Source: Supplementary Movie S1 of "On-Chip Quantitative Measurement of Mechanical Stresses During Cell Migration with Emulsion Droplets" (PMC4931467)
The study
The authors place soybean oil droplets, as deformable obstacles, in narrow PDMS microchannels and film migrating immune-type cells, to study migration under confinement and to use droplet shape as a sensor of mechanical stress.

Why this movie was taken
It is part of the basic description of the device. Neutrophil-like HL-60 cells (DMSO-differentiated, expressing GFP-actin) were seeded in a loading well and imaged live at 37 °C by confocal microscopy, with no added chemoattractant; no drug treatment is mentioned for this movie. Green: actin; blue: nuclei (Hoechst 33342); red: oil droplet (Nile Red); grey: transmitted-light view. Single panel: one horizontal channel (14 µm wide, 8 µm high by design) blocked with a droplet, opening on the right into the loading chamber with many cells. Scale bar 40 µm. The frame interval is not stated, and the printed clock reads 00:00 min in both the first and last frames, so it cannot be used for timing.

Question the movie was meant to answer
How do cells behave in a channel containing a droplet, and what happens to the cells and the droplet when they meet?

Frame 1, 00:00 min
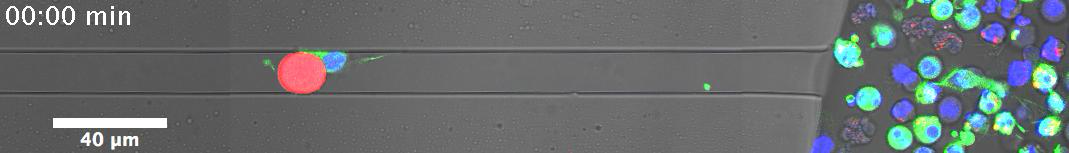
Differentiated HL-60 cells crawl much as neutrophils do: actin polymerisation pushes out a leading edge while myosin contraction pulls in the rear. In other confined leukocytes, pressing against the walls can replace strong adhesion, and the nucleus, the stiffest large part, often limits passage through tight gaps. Here the channel confines the cell and an oil droplet obstructs it. The droplet's interfacial tension resists deformation, so its shape can report how hard a cell pushes. With no added attractant, entry probably reflects spontaneous migration and confinement.

One cell has already reached the droplet. Its nucleus sits on the chamber side, beside the wall, while GFP-actin extends into the gap between droplet and wall. A thin actin strand trails toward the chamber, probably a retracting tail, which suggests the cell entered from there and is polarised into the channel. A small actin patch beyond the droplet may be its leading tip, already through. The droplet fills nearly the full channel width and is slightly longer along the channel (about 17 by 14.5 µm), as expected if the walls squeeze it; this is the outline against which later dents can be judged.

In the chamber, most cells are rounded and a few elongated. GFP-actin varies widely, and some Hoechst-bright cells show almost none, through low expression or possibly poor viability.

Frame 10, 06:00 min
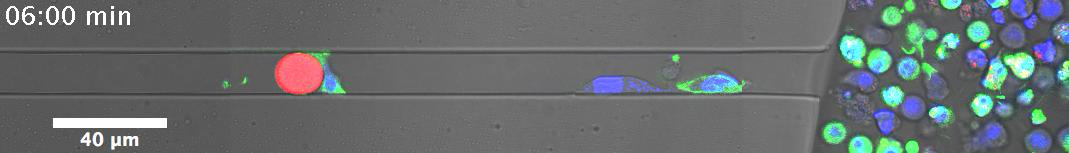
The cell at the droplet tries the gap along one wall, fails to bring its nucleus through, and repolarises. Its tail retracts, then an actin-rich protrusion grows past the droplet along the wall, reaching at least 15 µm by 04:00. The nucleus stays wedged on the chamber side, and by 06:00 the protrusion has withdrawn, while nucleus and actin have shifted toward the opposite wall. The nucleus probably limits passage, and withdrawal may let actin polymerisation restart elsewhere. The droplet barely moves and keeps its length-to-width ratio near 1.2, so thin actin in the gap produced no clear in-plane deformation.

Two more cells enter and elongate against a wall. The first, nearly without GFP-actin, covers about 65 µm between 01:20 and 06:00 (roughly 14 µm/min by the printed clock), trailing rounded rear material, so weak signal here reflects low expression, not poor viability. A GFP-actin-rich cell follows.

The small actin patch earlier called a leading tip stays separate from this protrusion and fragments; it is more likely a remnant or side thread.

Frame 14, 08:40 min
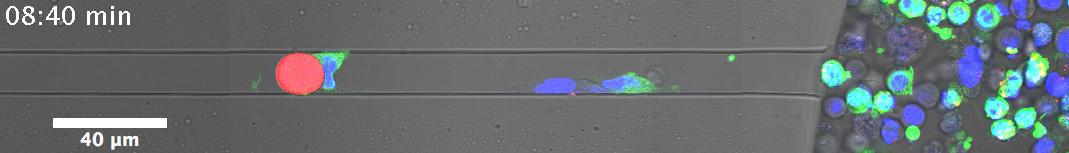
The cell at the droplet still does not get past; instead it spreads across the channel and shifts its actin again. Its nucleus, near one wall at 06:00, stretches between both walls and curves against the droplet. GFP-actin withdraws from that side and gathers at the wall of the first attempt, extending about 5 µm back toward the chamber, which could be a retracting rear or the start of a reversal. The nucleus is the visibly deformed partner; the droplet keeps its outline and place, consistent with a soft cell producing too little stress to dent it from one side.

The GFP-actin-rich follower covers roughly 29 µm by 07:20, catches the dim leader, then slows to about 4 µm/min. The leader keeps moving at roughly 7 µm/min, half its earlier rate. The follower is probably held up by the cell ahead, though a pause in its own cycle is possible. Its actin gathers at the rear, where fragments are shed, suggesting tail contraction and incomplete detachment.

A rounded cell reaches the channel mouth but does not enter.

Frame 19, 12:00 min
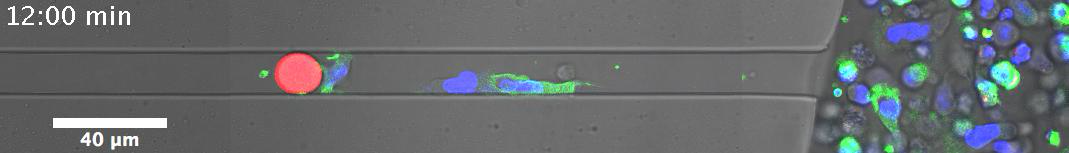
The cell at the droplet stops pressing in one place and searches in other directions, still without getting past. GFP-actin holds the first-attempt wall until 10:00; the nucleus then drops toward the opposite wall, and by 11:20 a ruffled actin protrusion points back toward the chamber. By 12:00 that protrusion has shrunk and the nucleus lies obliquely, partly withdrawn from the droplet. This looks like unstable polarity rather than a completed reversal, perhaps because no stable front wins. The droplet keeps its outline and place.

The leader's nucleus covers about 21 µm by 10:00, then slows to roughly 6 µm/min and becomes rounder and notched, some 40 µm short of the blocked cell's nucleus, so contact cannot explain the slowing.

The follower nearly stalls from 09:20 to 10:40 while the gap ahead widens, which weakens the earlier idea that the leader held it up. Its actin forms a front cap, then lobes at both ends; the rear lobe shrinks and its nucleus surges about 11 µm after 11:20, consistent with rear contraction after a pause.

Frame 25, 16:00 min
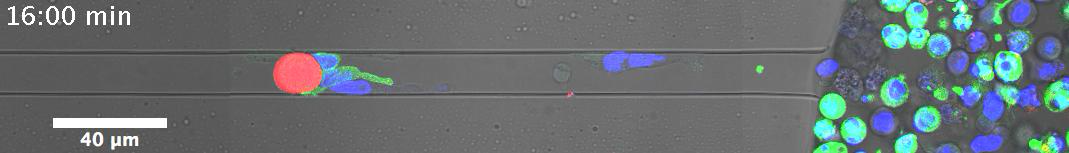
The channel now carries a convoy that packs up behind the droplet, because cells can slide past one another but not yet past the droplet. The GFP-actin-rich follower surges about 63 µm in 4 min; its front overlaps the leader by 14:00, the two nuclei lie side by side at 14:40, and it then passes. The leader never fully plugged the lane, so the earlier stall more likely came from the follower's own polarity cycle. By 16:00 three nuclei crowd the droplet's chamber side, and the follower trails a narrow GFP-actin tail, probably an incompletely retracted rear.

The blocked cell reverses no further. Its wall-bound actin withdraws by 14:00, its nucleus flattens against the droplet, then shifts to the first-attempt wall as the follower arrives, perhaps displaced. Faint actin reappears beyond the droplet there, probably a renewed protrusion.

A fourth cell, with little GFP-actin, enters at 13:20. Its lobed nucleus first spans the channel, then elongates along a wall while covering about 65 µm by 16:00. The droplet keeps its outline and place, so three cells behind it do not dent it measurably.

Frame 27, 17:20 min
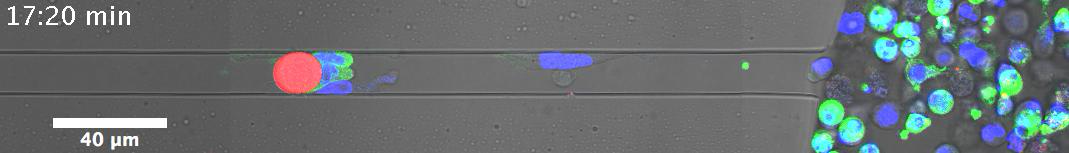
The convoy compacts behind the droplet as its trailing cells pull in their rears, but no nucleus gets past. The follower's narrow GFP-actin tail shortens by roughly 12 µm into a rounded knob by 16:40, probably through myosin contraction and release of adhesions. By 17:20 actin-rich rear lobes end almost level across two of the crowded cells. The leader's nucleus stays about 13 to 15 µm long against the opposite wall, while its trailing Hoechst-positive material draws in at roughly 13 µm/min.

Thin GFP-actin still reaches some 15 µm past the droplet along the first-attempt wall, and the follower sends another strand into the opposite gap, so actin can enter both gaps while nuclei stay behind. A bright patch further ahead at 16:40 fades by 17:20; it lies in mid-channel, away from the wall that carries the thin actin, so it is probably a drifting fragment. The droplet neither shifts nor visibly changes shape, despite the added neighbours.

The fourth cell advances at about 18 µm/min, sending faint actin ahead along the wall. Its nucleus squeezes past a rounded object without stalling, so partial obstruction alone need not stop a cell.

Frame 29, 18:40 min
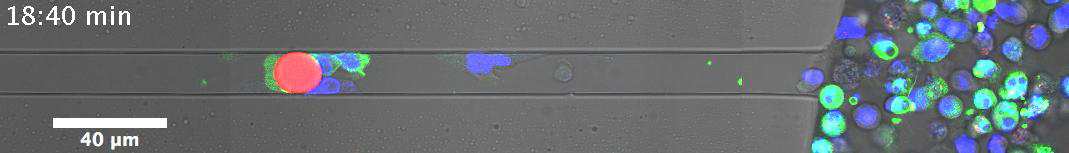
A cell in the crowd now pushes a broad actin front around the droplet while every nucleus stays behind. GFP-actin appears on the far face by 18:00 near both walls, then spans almost the whole channel by 18:40, reaching only about 3 to 5 µm beyond the oil. Actin polymerisation probably drives this sheet through the gaps around the droplet. Its owner cannot be traced, but the follower, whose actin ran into the opposite gap at 17:20, is a likely candidate. The droplet keeps its outline and place, so the front slips around it without denting it visibly.

On the chamber side, one GFP-actin-rich cell, probably the first blocked one, extends a ruffled, pointed edge about 6 µm backward and its nucleus separates from its neighbour's. This looks like the start of a reversal, though a spreading rear is possible. The leader draws in its trailing Hoechst-positive material by about 14 µm.

The fourth cell covers about 25 µm, its nucleus changing from elongated to lobed without stalling. Nuclear deformation alone therefore does not stop migration; the droplet gap is probably the tighter constraint.

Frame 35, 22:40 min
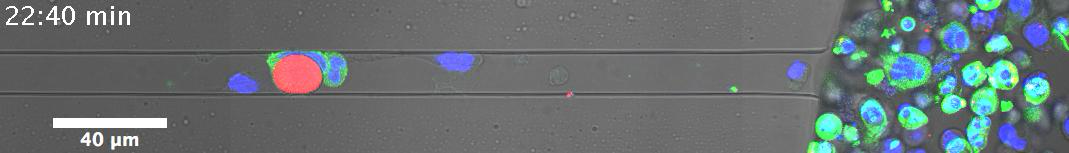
The droplet is no longer an absolute barrier: one nucleus gets past it, and another is now squeezing through on the opposite side. The nucleus beside the wall opposite the first-attempt wall, most likely the dim leader's, is a thin band along the droplet at 20:00 and is through by 20:40, covering about 25 µm in 80 s. It then pauses and creeps on at roughly 3 µm/min, perhaps because its rear is still releasing.

The broad GFP-actin front lengthens until 20:00, collapses as this nucleus emerges, and regrows along the first-attempt wall. Behind it, a nucleus, probably the blocked cell's, flattens into a thin band between droplet and wall by 22:00. The droplet now yields: its length-to-width ratio rises from about 1.18 to 1.24 as the first nucleus passes and stays there, its width falling by about 0.5 µm. Nuclei in the gap therefore load it enough to work against its interfacial tension, which thin actin alone did not.

The suspected reversal fails: the backward actin edge retracts by 21:20. The fourth cell slows to about 3 µm/min with a brief backslide, well before contact; increased resistance in the plugged channel is one possible cause.

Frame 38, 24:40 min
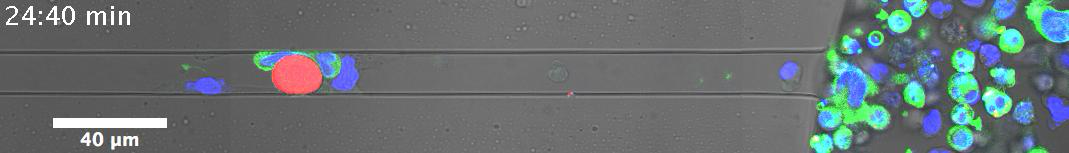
The second nucleus is now emerging past the droplet, but slowly. Its leading part swells beyond the oil while a thin band stays pinched along the first-attempt wall, and its GFP-actin front gains only about 4 to 5 µm in 2 min. Another nucleus, probably the follower's, tucks in behind it. The droplet is pressed further: its edge on that wall draws back slightly, its width falls to 13.8 µm and its length-to-width ratio rises from about 1.25 to 1.29, so the nuclei in this gap are probably increasing the load.

The first nucleus through resumes at roughly 9 µm/min after 23:20, consistent with its rear coming free.

The fourth cell ends its pause abruptly. Its nucleus stretches to about 22 µm and covers some 35 µm in 80 s, then shortens and widens against the crowd. Because the channel was still plugged, resistance is an unlikely cause of its slowing; its own polarity cycle fits better.

In the chamber, a large cell with a lobed nucleus crawls about 20 µm toward the mouth and spreads actin, showing vigorous motility without added attractant.

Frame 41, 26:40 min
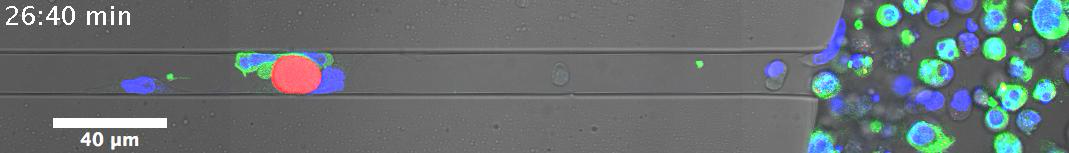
The droplet is now dented most strongly, as the crowd wedges into the gaps beside it. At 25:20 it measures about 18.6 by 13.4 µm (ratio near 1.4, against 1.2 before any nucleus passed), and its shoulder facing the rear GFP-actin-rich nucleus is flattened on that side only. By 26:40 it has relaxed to about 1.3, still in place, so interfacial tension pulls it back as the load eases.

The second passage remains slow. Along the first-attempt wall, the GFP-actin front gains about 6 µm and a side lobe curls onto the droplet's far face, while more Hoechst-stained nucleus fills the part beyond the oil. The actin-rimmed nucleus behind, probably the follower's, is separate from it and looks smaller as it is drawn into the same gap. The fourth cell's nucleus slides to the opposite wall and advances about 5 µm into the corner there, so it too may add to the load.

The first nucleus through surges about 16 µm by 25:20, then slows to roughly 5 µm/min, so its motion stays intermittent even in open channel.

The large chamber cell passes the mouth without entering. A GFP-dim cell instead follows the chamber wall around the corner, its nucleus elongated, and reaches the mouth by 26:40; wall contact probably guides it.

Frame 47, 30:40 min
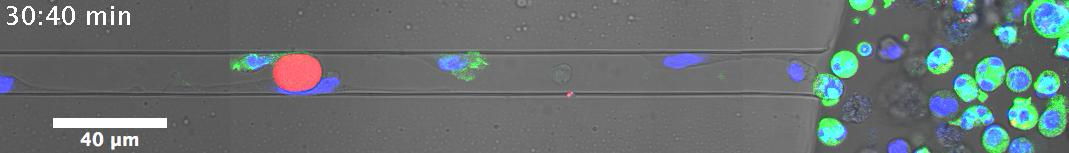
One blocked cell now gives up and turns back. The actin-rimmed nucleus behind the droplet, probably the follower's, pulls out of the gap. Its GFP-actin sharpens into a point toward the chamber by 28:40, then leads as a ruffled front while the nucleus travels about 40 µm in 2 min. This is a true polarity reversal. The obstacle may starve the old front, and no attractant fixes one, although in other work similar cells also reversed in tapered channels inside attractant gradients (PMC7804120).

The second nucleus first clears the droplet at about 27:20, then rests against its far face. Its cell barely advances: its front retracts, then regrows, while thin actin stays in the gap, probably an undetached rear. Along the opposite wall, the fourth cell's nucleus flattens into a band beneath the oil. The droplet stays elongated (ratio near 1.3) with the follower gone, so cells in the gaps probably matter more than crowding behind.

The first cell through leaves the field. The GFP-dim cell lingers at the mouth until 28:40, then runs in at roughly 21 µm/min, approaching the reversed cell along the same wall.

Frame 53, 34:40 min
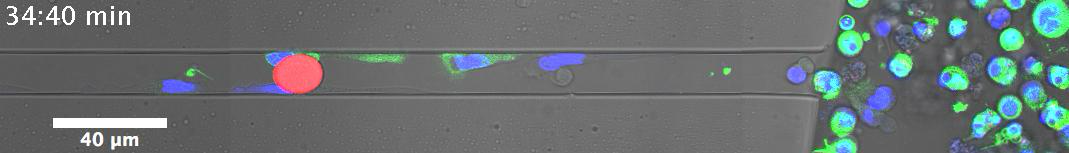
Two polarity reversals and a passage now send cells through the channel in opposite directions. The second cell past the droplet turns back: its nucleus presses against the far face by 31:20, and from 32:40 GFP-actin grows along the first-attempt wall to about 28 µm beyond the oil on the chamber side. The thin actin in the gap, which I called an undetached rear, probably gave rise to this front.

Along the opposite wall, Hoechst-stained material emerges by 31:20 and leads by some 24 µm at 32:40 before slowing, while a second mass slips from beneath the droplet by 34:40. Only the fourth cell was seen to enter this gap, and each mass is smaller than most whole nuclei here, so they are probably two lobes of its nucleus drawn far apart. The droplet stays elongated, with a nucleus or lobe still in a gap.

The reversed follower runs about 35 µm in 2 min, meets the oncoming GFP-dim cell at 32:40, then repolarises and retreats about 28 µm. This resembles contact inhibition of locomotion, although a spontaneous switch is possible; the GFP-dim cell slows, then advances behind it.

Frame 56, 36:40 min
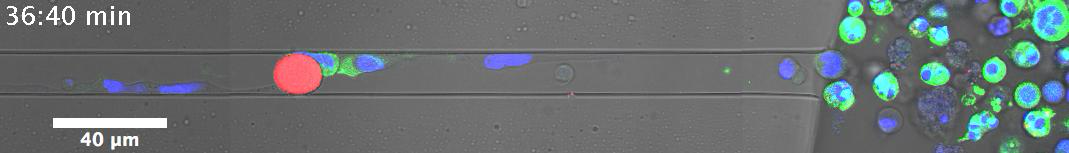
The second cell completes its reversal by bringing its nucleus back past the droplet along the first-attempt wall. The nucleus spans the gap at 36:00 and lies mostly on the chamber side by 36:40, about 80 s against minutes for its first passage. The opposite gap has emptied, which probably leaves the droplet freer to yield; a front already established beyond it may also help. As the gaps clear, the droplet recoils in place from a ratio of about 1.28 at 35:20 to 1.19 at 36:40, its value before any nucleus passed. Its deformation was therefore elastic, held only while nuclei loaded it.

The follower keeps returning at about 18 µm/min behind ruffled GFP-actin, slides by the wall-bound actin that I assigned to the second cell's front, and nearly meets that cell by 36:40. If the assignment is right, contact need not trigger reversal, which weakens contact inhibition as the cause of the follower's earlier turn.

Beyond the droplet, the trailing Hoechst-stained body reaches roughly 17 µm/min and gains on the leading one, as expected if they are lobes of one nucleus being pulled together.

A GFP-dim chamber cell crawls about 25 µm to the mouth behind faint actin, then rounds there; the GFP-dim cell in the channel advances at about 9 µm/min.

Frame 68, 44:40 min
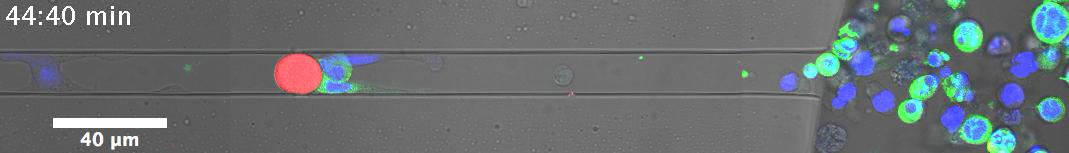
The second cell's reversal stalls: its nucleus stays against the droplet's chamber-side face, crosses to the wall opposite the first-attempt wall by 42:00, and is still there at 44:40. A thin GFP-actin strand reaches about 35 µm toward the chamber along that wall. It ends in a knob at 43:20 and shortens by roughly 14 µm, so it is probably a retracting tail of a cell again polarised toward the droplet.

The follower turns chamberward, meets the oncoming GFP-dim cell at 39:20, then runs back to the droplet, covering about 16 µm in its fastest 40 s. A second retreat from the same neighbour partly restores contact inhibition of locomotion, though spontaneous switching remains possible. The GFP-dim cell pauses, then advances into the crowd. Three nuclei again pack behind the droplet, which keeps its relaxed outline (ratio near 1.2) throughout, so crowding behind it, with both gaps free of nuclei, does not dent it.

Beyond it, the two Hoechst-stained bodies merge into one by 38:00, as expected for lobes of one nucleus. It slows to below 3 µm/min, stretches across the channel, and at 43:20 sends lobes along the first-attempt wall, some of which leave the field or the focal plane.

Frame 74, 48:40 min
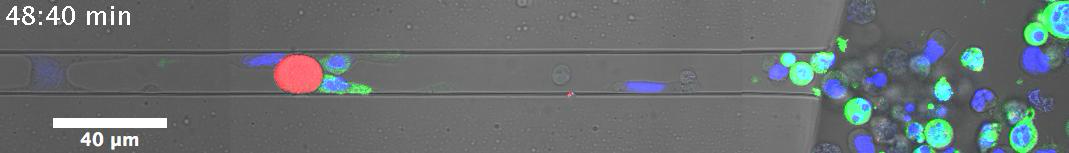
The GFP-dim cell gets past the droplet on its first visible attempt, while two GFP-actin-rich cells stay behind. Its nucleus flattens along the first-attempt wall and creeps at roughly 3 µm/min from 45:20 to 46:40, then slides through the gap and gains about 10 µm in the last 40 s. This slow entry and quick exit fit a stiff nucleus being deformed before it is released. The droplet reports the load: its ratio jumps from 1.2 to 1.26 by 45:20, its shoulder beside the nucleus flattened, holds near 1.28 until 48:00, and begins to fall as the nucleus leaves. The leader and the fourth cell also passed with little GFP-actin, but only after about 5 and 10 min at the droplet, and too few cells have been seen to link expression to passage.

The second cell's strand along the opposite wall fades by 46:40, as expected for a retracting tail. By 48:40 its actin extends about 6 µm toward the chamber again, either a new front or a contracting rear.

Another GFP-dim cell runs in at roughly 18 µm/min, its nucleus changing from notched to elongated along the wall before slowing. A neighbouring nucleus advances briefly, then settles at the mouth. Beyond the droplet, the leading nucleus has stopped, its cell spanning the channel.

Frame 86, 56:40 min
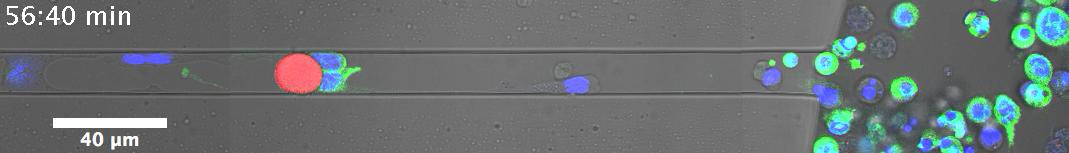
Cells in the channel change direction with no visible contact between them, so meeting a neighbour is not required for turning. Another GFP-dim cell carries its nucleus about 54 µm inward by 54:00, then runs back about 31 µm in 2 min, at up to 25 µm/min, with its thin tail now toward the droplet. One GFP-actin-rich cell, at first beside its neighbour, backs about 16 µm away along the first-attempt wall, then returns to the droplet from 52:40. When it and the GFP-dim cell turned, their nuclei were over 40 µm apart, which favours spontaneous switching over contact inhibition, unless fine unlabelled processes touched.

The other GFP-actin-rich cell stretches an actin-rich rear lobe backward at 49:20 and draws its nucleus into two lobes joined by a thin bridge, but pulls them in by 50:40, probably an abortive reversal. By 56:40 two nuclei again fill the channel behind the droplet, with ruffled actin pointing chamberward.

Past the droplet, the earlier GFP-dim cell clears the gap and covers about 40 µm before stalling; the leading nucleus creeps onward again. The droplet recoils from a ratio of about 1.26 to 1.21 by 49:20, once the nucleus has left the gap, and then stays near that value in place.

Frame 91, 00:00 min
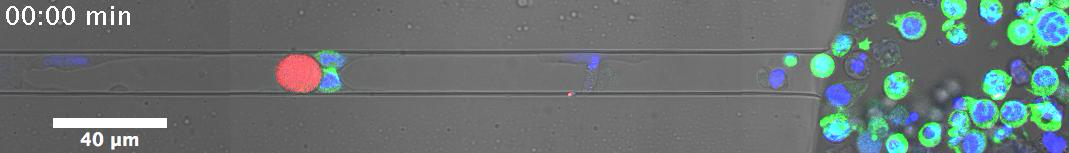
The two GFP-actin-rich cells end the hour (60:00; the printed clock rolls over to zero) still blocked by the droplet. Their chamberward ruffle grows slightly until 57:20, then collapses within 40 s, so this is another reversal that failed. Faint actin reaches along the walls and just past the droplet, but both nuclei stay behind as separate, tapered bodies, again favouring the nucleus as the limiting part. The droplet remains slightly oval and in place.

Beyond it, the GFP-dim cell that passed resumes after its stall: its nucleus slips back about 4 µm, covers roughly 32 µm in the 2 min to 59:20, then stops. The leading nucleus leaves the field.

The reversing GFP-dim cell in mid-channel turns again. Its nucleus moves about 8 µm toward the droplet, then crosses to the opposite wall and goes 12 µm back, finally bending along the wall. Without added attractant, its polarity probably has no lasting bias.

At the mouth, a nucleus edges in and withdraws, while chamber cells keep extending and retracting tails.

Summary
Neutrophil-like cells crawl through the channel in bursts, with a GFP-actin-rich front and a retracting tail, without added attractant. The droplet leaves only narrow gaps along the walls. Thin actin enters these easily, but nuclei lag and flatten, so the nucleus is probably the limiting part.

The first cell probed the gap from 0:00 and failed repeatedly. By 16:00 others had crowded behind it. A dim cell's nucleus passed at 20:00–20:40; a GFP-actin-rich cell, probably the first one, followed slowly, its nucleus first clear at about 27:20. The nucleus of a second dim cell emerged along the opposite wall from 31:20 to 35:20, probably as two lobes that later merged, and a third dim cell passed around 48:00.

Polarity was unstable. One blocked cell turned back at 28:40–30:40, and the GFP-actin-rich cell that had passed brought its nucleus back by 36:40. At 60:00 (clock rolled over) two GFP-actin-rich cells remained blocked.

The droplet stayed in place but changed shape reversibly. Always slightly longer along the channel (length-to-width about 1.2), it kept that outline while cells only crowded behind it or sent actin around it. It elongated when nuclei entered the gaps (1.24 at 20:00, nearly 1.4 at 25:20, about 1.28 at 45:20–48:00) and recoiled to about 1.2 once they left (36:40, 49:20).

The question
The movie answers it well for behaviour. Cells enter spontaneously, elongate along walls, pause, overtake and reverse. At the droplet they send actin around it, stall with the nucleus behind (0:00, 16:00), then squeeze through a wall gap (20:00–20:40, 24:40, 48:40), turn back (28:40–36:40) or remain blocked (final frame). The droplet is not pushed along, and nuclei deform far more than it does, but it is dented: at 25:20 it is about 1.5 µm longer and 1 µm narrower than before any nucleus passed, with the shoulder beside one nucleus flattened.

The mechanical answer is suggestive. Droplet shape tracks nuclei in the gaps through two cycles of load and recoil, so it works as a sensor and recovers like a liquid held by interfacial tension. But this is one plane of one droplet, without measured tension, so no stress follows from it. Uneven GFP-actin and crowded nuclei leave some cell identities uncertain.

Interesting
1. Cells turn without visible contact (52:40–56:40), and several reversals fail. Polarity may switch spontaneously when no attractant stabilises a front, although similar cells also reversed in tapered channels inside attractant gradients (PMC7804120). Confidence is fairly high for the behaviour, moderate for the cause. Test single cells in empty channels, with and without an fMLP gradient, using a membrane label to reveal hidden contacts.

2. All three GFP-dim cells seen to reach the droplet passed and stayed past; of two GFP-actin-rich cells one never passed and the other came back. Overexpressed actin could stiffen cells, or brightness could track differentiation or nuclear shape. Confidence is low, because few cells were followed. Score passage against GFP intensity, and compare with Lifeact or unlabelled cells.

3. One nucleus took minutes to pass but returned within about 80 s (36:00–36:40), while the droplet was less deformed (1.23 at 36:00) than on the slow outward passage, when other nuclei also wedged beside it. Sharing the gaps, rather than the gap itself, may set transit time; softening of the nucleus by its first passage is the alternative. Confidence is low, from one cell. Send single cells through repeated identical gaps, varying droplet tension and lamin A, whose overexpression slows HL-60 passage through pores (PMC6288403), while measuring transit time and droplet shape.

